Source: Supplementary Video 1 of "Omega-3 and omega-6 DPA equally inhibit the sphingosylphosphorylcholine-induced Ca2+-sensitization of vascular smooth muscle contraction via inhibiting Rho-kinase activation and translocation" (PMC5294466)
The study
The authors test whether two forms of the fatty acid docosapentaenoic acid (n-3 and n-6 DPA) alter how vascular smooth muscle responds to the lipid sphingosylphosphorylcholine (SPC), using pig coronary artery strips and cultured human coronary artery smooth muscle cells.

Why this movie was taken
It is the SPC recording without DPA, for comparison with two companion movies of cells pretreated with n-3 or n-6 DPA. Human coronary artery smooth muscle cells were grown to near confluence in a glass-based dish, then kept 48 h in medium without serum or growth factors to obtain the contractile cell type. SPC (30 µM) was added and the cells were filmed; the exact moment of addition relative to the first frame is not stated. Single panel, greyscale transmitted-light view (it looks like phase contrast), with no fluorescent marker. One image every 30 s for 30 min, 61 frames; the clock at top left reads h:min:s. No scale bar in the frames.

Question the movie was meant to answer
Does the shape or arrangement of the cells change during 30 min with SPC, and if so how, when and in which cells?

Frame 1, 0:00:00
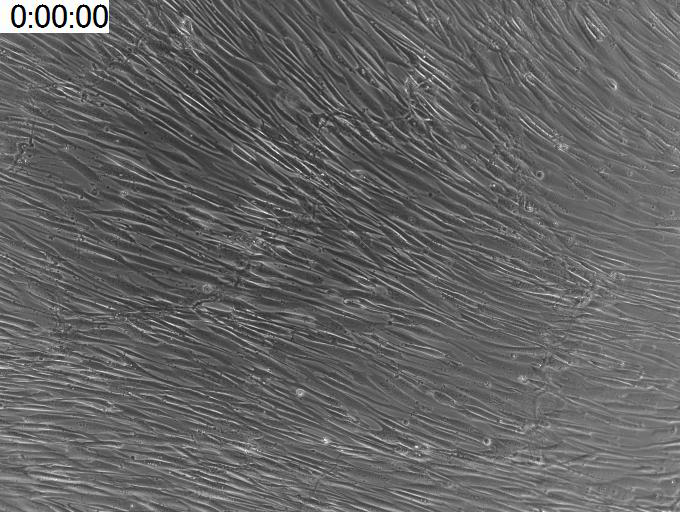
These human coronary artery smooth muscle cells form a nearly confluent sheet, probably linked mechanically, and at clock zero they look extended rather than contracted. They are long, thin spindles packed side by side, and their shared orientation bends gradually across the field, as crowded spindle cells tend to arrange themselves. No wide cell-free gaps have opened, and only a few small rounded bodies, perhaps loose or dying cells, sit among them. Irregular seams cross the alignment, probably where cells overlap or matrix has gathered; they could be weak points if the sheet comes under tension.

Smooth muscle cells carry actin and myosin II anchored through adhesions to the dish and to neighbours. Phosphorylation of myosin light chain drives force, and myosin phosphatase reverses it. In other work on vascular smooth muscle, SPC acts through the kinase Fyn and then Rho-kinase, which inhibits the phosphatase, so force can rise without a matching rise in calcium (PMC12187668). In arteries this kind of sustained contraction is linked to vasospasm.

The 48 h without serum was meant to favour the contractile state; the slender shape fits, but shape alone cannot prove it. The test is whether 30 µM SPC makes these cells shorten and pull away from their anchors. SPC may already be present, but no retraction is evident yet.

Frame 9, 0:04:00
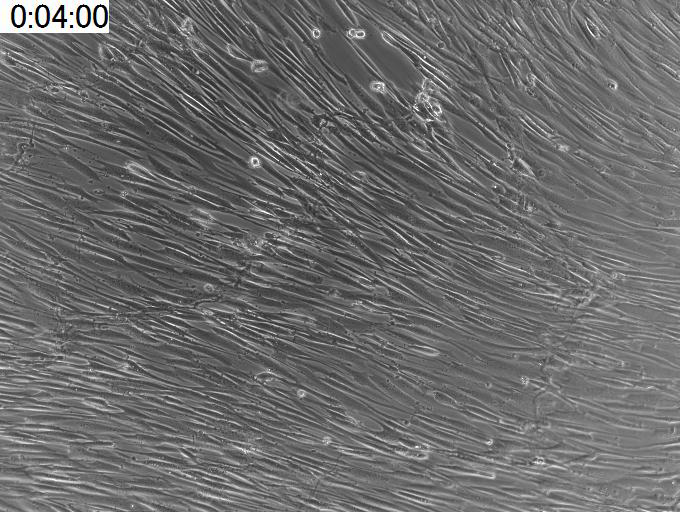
A minority of the smooth muscle cells have begun to contract hard enough to lose their hold on the dish, while most of the sheet stays stretched. The change starts almost at once: cells at the tangled seam near the upper edge are already thicker at 0:30, and by 1:00 they have drawn together and a bare patch has opened beside them. The patch lengthens into a strip along the cell axis as cells at its far end recoil the other way into bright-haloed balls by about 2:30. A spindle flanking the strip is still long at 3:00 and a ball by 3:30. This partly supports the seam as a weak point, but another cell, already thickened at 1:00, rounds up deeper in the sheet by 4:00 among neighbours that remain extended, so a seam is not required.

Collapse along the long axis, with cells recoiling toward both ends of the strip, suggests actomyosin force overcoming adhesions, consistent with SPC acting through Rho-kinase, though neither is measured here. The patchiness probably reflects uneven adhesion or sensitivity. Detachment through lipid toxicity remains possible, since rounding alone cannot exclude injury.

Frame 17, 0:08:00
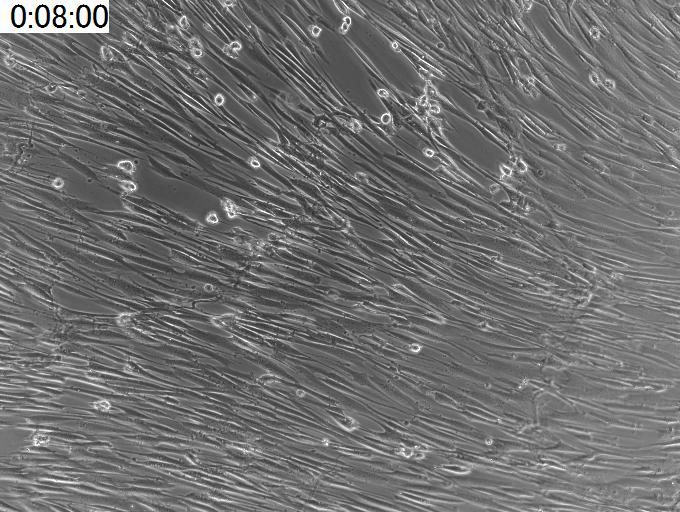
The contraction is recruiting cells in separate parts of the sheet, so it is no longer tied to the first opening. In the left-centre, cells already thickened at 4:00 shorten into haloed bodies, and the space between them clears abruptly between about 5:30 and 6:00. The cells end up as compact balls at both ends of a bare strip, which suggests that their attachments gave way and each cell recoiled toward a surviving anchor. Slow thickening followed by sudden clearing fits tension building until adhesions fail. In the same half minute, cells far away at the lower-left margin also snap back into a small clump and bare the dish behind them.

Between 7:30 and 8:00 another strip opens between the earlier clump and the neighbouring seam, again along the cell axis. Single cells also round up among extended neighbours, so collapse need not spread from cell to cell; staggered thresholds for SPC-driven actomyosin force probably explain the timing. Most balls stay near where they formed, implying residual attachment, but this does not exclude injury. Most of the sheet, particularly the lower right, remains elongated.

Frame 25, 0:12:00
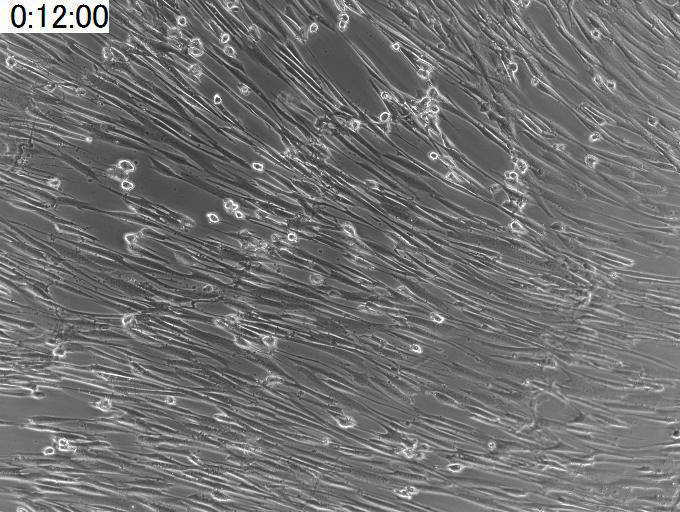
More smooth muscle cells are giving way across the sheet, some beside earlier failures and some in regions that were still extended at 8:00. Below the left-centre strip, a cell pulls in to a thick, bright-edged wedge by about 9:30 and then changes little, while the bare area beside it enlarges. In the lower left, where the first clump formed at 6:00, a second gap that was small at 8:00 widens along the cell axis. A cell at one end of it is a ball by 10:00, and this ball is then carried along the axis and out of view by 11:30, so a rounded cell can still be pulled by whatever it remains tied to, although drift is possible. A spindle farther along becomes a ball by about 11:30. New rounded cells and a bare strip appear in the upper right by 9:30, and a bare patch opens at the lower-right margin around 9:00.

Each final collapse takes a minute or two at most, yet onsets are spread over many minutes, so the sheet's gradual loss reflects staggered individual failures more than slow shortening of every cell. Balls formed earlier show no clear respreading. That fits sustained Rho-kinase inhibition of myosin phosphatase, but lost adhesion or injury could also keep them round. Many cells remain elongated beside new gaps, especially in the lower right, so losing a neighbour does not promptly trigger collapse.

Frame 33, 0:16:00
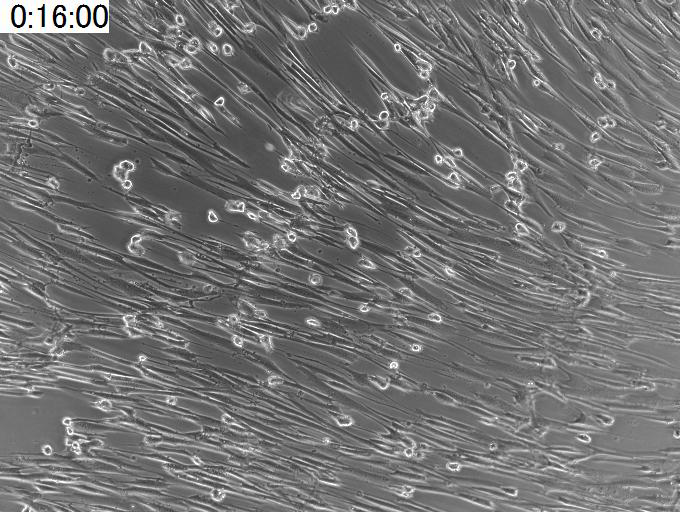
The collapse has now reached the middle of the sheet, and it still comes as abrupt local failures. Between 12:30 and 13:30 two bare strips open along the cell axis. Beside one, a cell thickens into a haloed body while another at the far end draws in to a ball by 14:00, as expected if a tensioned line of cells parted and its ends recoiled. Beside the other strip, cells bunch against the central seam, which probably acts as an anchor here more than as a weak point. A ball that had sat still in front of the seam since about 4:00 is swept onto it between 12:30 and 13:30, travelling a few of its own widths with a newly shortened cell just behind it. The contracting neighbour probably dragged it, so rounded cells are still tied to the sheet.

Further spindles shorten singly below the centre, and by 16:00 a few in the lower right, beside the patch that opened there earlier, have rounded too; that region lags rather than resists. A defocused body above the upper strip at 16:00 is probably a cell floating off the dish, though its origin is not seen. Older balls show no clear respreading, consistent with sustained Rho-kinase-driven tension, but detachment or injury remains possible. Most cells are still elongated.

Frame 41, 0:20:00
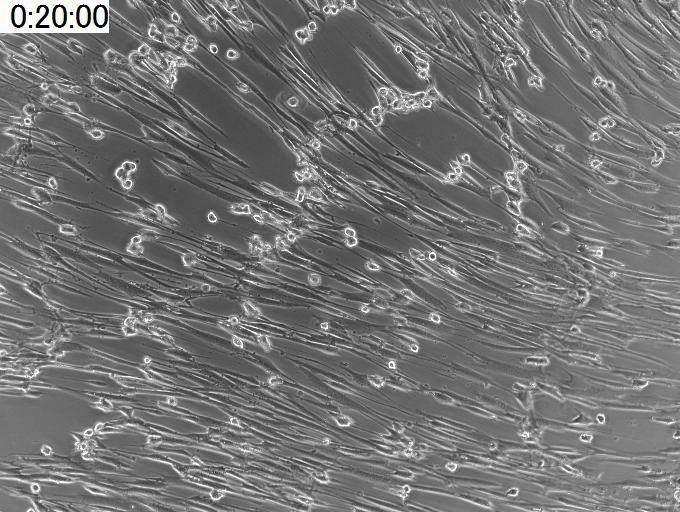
Contracting cells keep pulling their rounded neighbours along, so force still passes between them after they have lost their spread shape. In the strip left of the upper centre, an isolated ball and the spindle beside it shift back along the cell axis from 16:30, and by about 18:30 they have joined a clump at the upper-left end. Cells at the other end pack against the central seam, leaving a long bare strip.

In the opening to the right of the central seam such a link can be seen. As the edge cells there bunch into a tight row of balls, thin straight strands still span the bare dish to a second group of rounded cells through 19:00; by 19:30 they are gone and the opening is clear. They are probably retraction fibres or drawn-out cell processes under tension. Similar tethers to cells or matrix probably carry the pull elsewhere, whereas loose, dying cells would more likely drift. The lower-left cluster also draws away from its widening gap, and single cells shorten along the right side and in the lower right. The defocused body is gone by 16:30, when a ball comes into focus nearby; it may be the same cell settling.

Older balls stay bright-edged without clear respreading or bursting, which fits sustained actomyosin tension and argues against widespread lysis, though milder injury remains possible.

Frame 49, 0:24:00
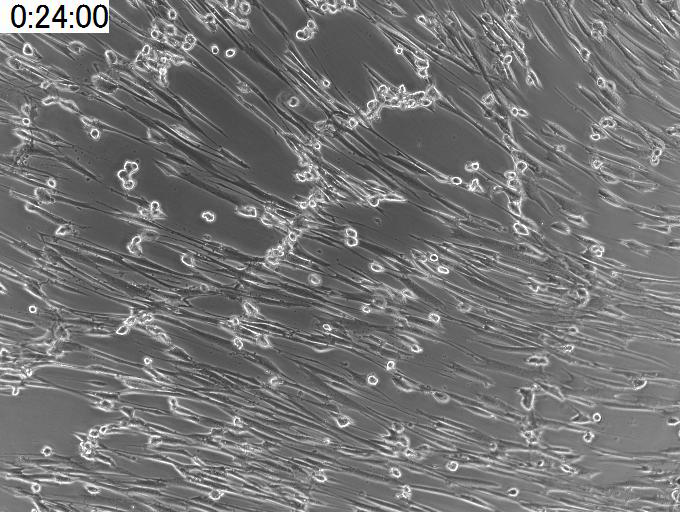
The central seam is now acting as a collecting point for contracting cells, with neighbouring bundles recoiling onto it from both sides. On its left, a loose group at the lower end is drawn inward by 20:30 and packs into a compact row, enlarging the bare strip behind it. On its right, a bundle that was still continuous at 21:00 has parted by 21:30. Its free ends pull back toward the seam, gather into a bright-edged wedge by 22:00, and then barely move. This fast recoil followed by arrest suggests stored actomyosin tension was released when the far attachments failed, and the remaining anchors then held the load.

The largest new loss of cover is farther out, in the upper right, where a strip between spindles roughly doubles in area as cells along its sides thicken and shorten. At the edge of the neighbouring opening, a cluster of balls separates by 22:00, one staying at the tip of an extended spindle. Links between rounded cells can therefore fail too. Single cells keep rounding elsewhere, but many below the centre remain elongated. Older balls show no clear respreading, so the response continues, though this cannot separate sustained Rho-kinase signalling from lost adhesion or mild injury.

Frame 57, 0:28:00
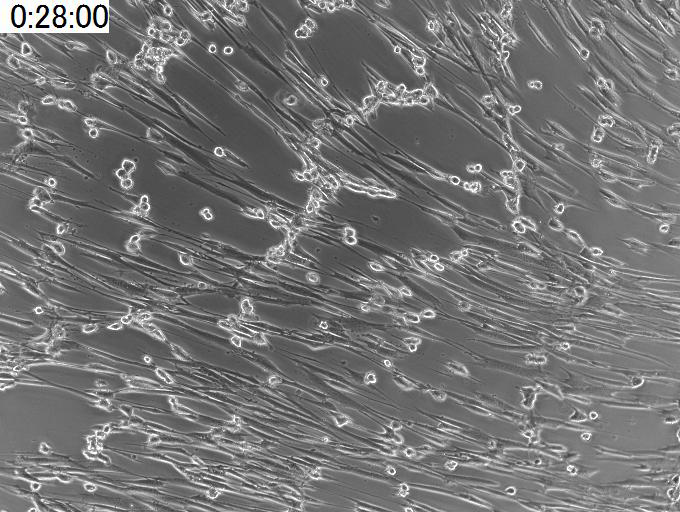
Smooth muscle cells are still giving way at 28 min, and tissue that had seemed to arrest is tightening again. In the group left of the long central strip, a spindle already thickened at 24:00 holds its shape until about 26:00, contracts to a short lens by 26:30 and is a ball by 27:30. It ends up beside a still-extended neighbour farther along the cell axis, as if its rear attachment failed and a surviving front tether drew it in. In the upper right, a shortened cell hangs from a bundle by a thin link at 24:00; the link parts by 24:30 and the cell stands alone as a rounded body by 25:00, while the bundle pulls back and the gap around it keeps widening.

The wedge right of the central seam did not stay arrested, as my last note implied: it narrows into a compact strand. The bare area below it gradually extends down the cell axis, with rounded cells at its far edge, so anchors there are probably yielding under continued actomyosin pull. The upper-left clump compacts too.

Many cells below the centre remain elongated, and older balls show no clear respreading. Continued compaction favours active tension over passive detachment, but Rho-kinase's role remains inferred.

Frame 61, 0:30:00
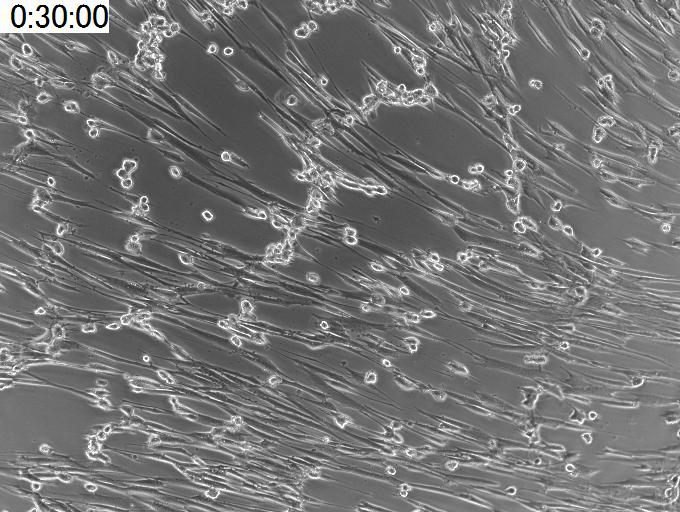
The cells are still contracting at 30 min, with no sign of a plateau or recovery. Left of the central seam, a thickened cell holds its shape until 29:00 and is a ball by 29:30, still at the tip of an extended spindle. Above it, a long process that had bridged the bare strip from the upper-left clump to the seam breaks between 28:00 and 28:30, and its two ends behave differently. The clump end springs back at once and the clump fuses with the group of balls above it, whereas the seam end shortens and then only creeps toward the seam, so surviving attachments or internal drag probably slow its recoil. At the seam's lower end, a beaded strand snaps back by 29:00 and joins the clump there. The strand right of the seam keeps tightening.

Over the whole recording, a stretched sheet became a mosaic of bare strips, clumps and still-elongated cells, through staggered failures starting within the first minute. That pattern favours sustained actomyosin force overcoming uneven anchorage, consistent with SPC acting through Rho-kinase. Without an untreated control, inhibitor or washout here, shape alone cannot prove that pathway or exclude injury in some cells.

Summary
These coronary smooth muscle cells form an aligned sheet, probably linked mechanically, in which actomyosin pulls against anchors on the dish and on neighbours. The sheet is extended at 0:00. By 0:30 cells at an upper seam are thicker, and by 1:00 a bare patch opens beside them. The left-centre and the lower-left margin fail together at 5:30 to 6:00, typically by slow thickening and then sudden recoil of cells into balls. The upper right and lower-right margin open around 9:00 to 9:30, and the middle at 12:30 to 13:30.

Rounded cells are displaced too: one in the lower left by 11:30, one onto the central seam by 13:30, and others into clumps from 16:30. By 24:00 bundles have recoiled onto the central seam from both sides. Clumps and strands still tighten at 30:00, while many cells, especially below the centre, remain elongated. Older balls show no clear respreading.

This pattern suggests sustained contraction overcoming uneven anchorage. In other work SPC raises force through Fyn and Rho-kinase, which inhibits myosin phosphatase (PMC12187668); this movie measures neither.

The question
Yes: both shape and arrangement change. Individual spindles shorten into thick bodies or balls, usually within a minute or two, and the aligned sheet breaks into bare strips, clumps and surviving bundles. The first change is visible by 0:30 to 1:00. Smooth, clearly bare dish grows from almost none at 0:00 to roughly 1% of the field at 8:00, 4% at 16:00, 9% at 24:00 and 12% at 30:00, without a plateau. It spreads from the upper and left regions to most of the field, and the upper right clears strongly after 20:00. Many cells, particularly below the centre and in the lower right, stay elongated.

The movie answers the descriptive question clearly, except that onset relative to SPC addition is unknown. It only partly supports SPC-driven contraction as the cause, because it contains no untreated control or inhibitor. In the two companion recordings of cells given n-3 or n-6 DPA before SPC, most cells stay extended, and the same measure ends near 3%, so filming alone probably does not explain the collapse. With one field each and no DPA-only control, this comparison suggests but cannot prove protection.

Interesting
First, the central seam collects recoiling cells from both sides by 24:00, so it probably anchors more strongly than the surrounding sheet. I am fairly confident of the gathering, less of the cause. Staining fibronectin, collagen and vinculin, or cutting the seam with a laser, would test this.

Second, neighbouring cells differ widely in timing: some round within minutes while others beside new gaps stay extended to 30:00. The variation is clear; its source could be SPC sensitivity, contractile state or adhesion. Live force and RhoA-activity imaging, followed by staining the same cells for contractile markers and adhesions, could separate these.

Third, tethers seem to transmit force after spreading is lost. Thin strands join two rounded groups across a bare opening until 19:00, and a process between the upper-left clump and the central seam breaks and recoils by 28:30. I am fairly confident of these links, less that they move every ball, since fluid drift could move some. Membrane and cadherin labelling and tether cutting would test this. Other authors report that coronary smooth muscle cells stimulated with SPC do not relax again and go on to die (PMC9857160), so SPC washout with a viability dye would show when contraction becomes injury.

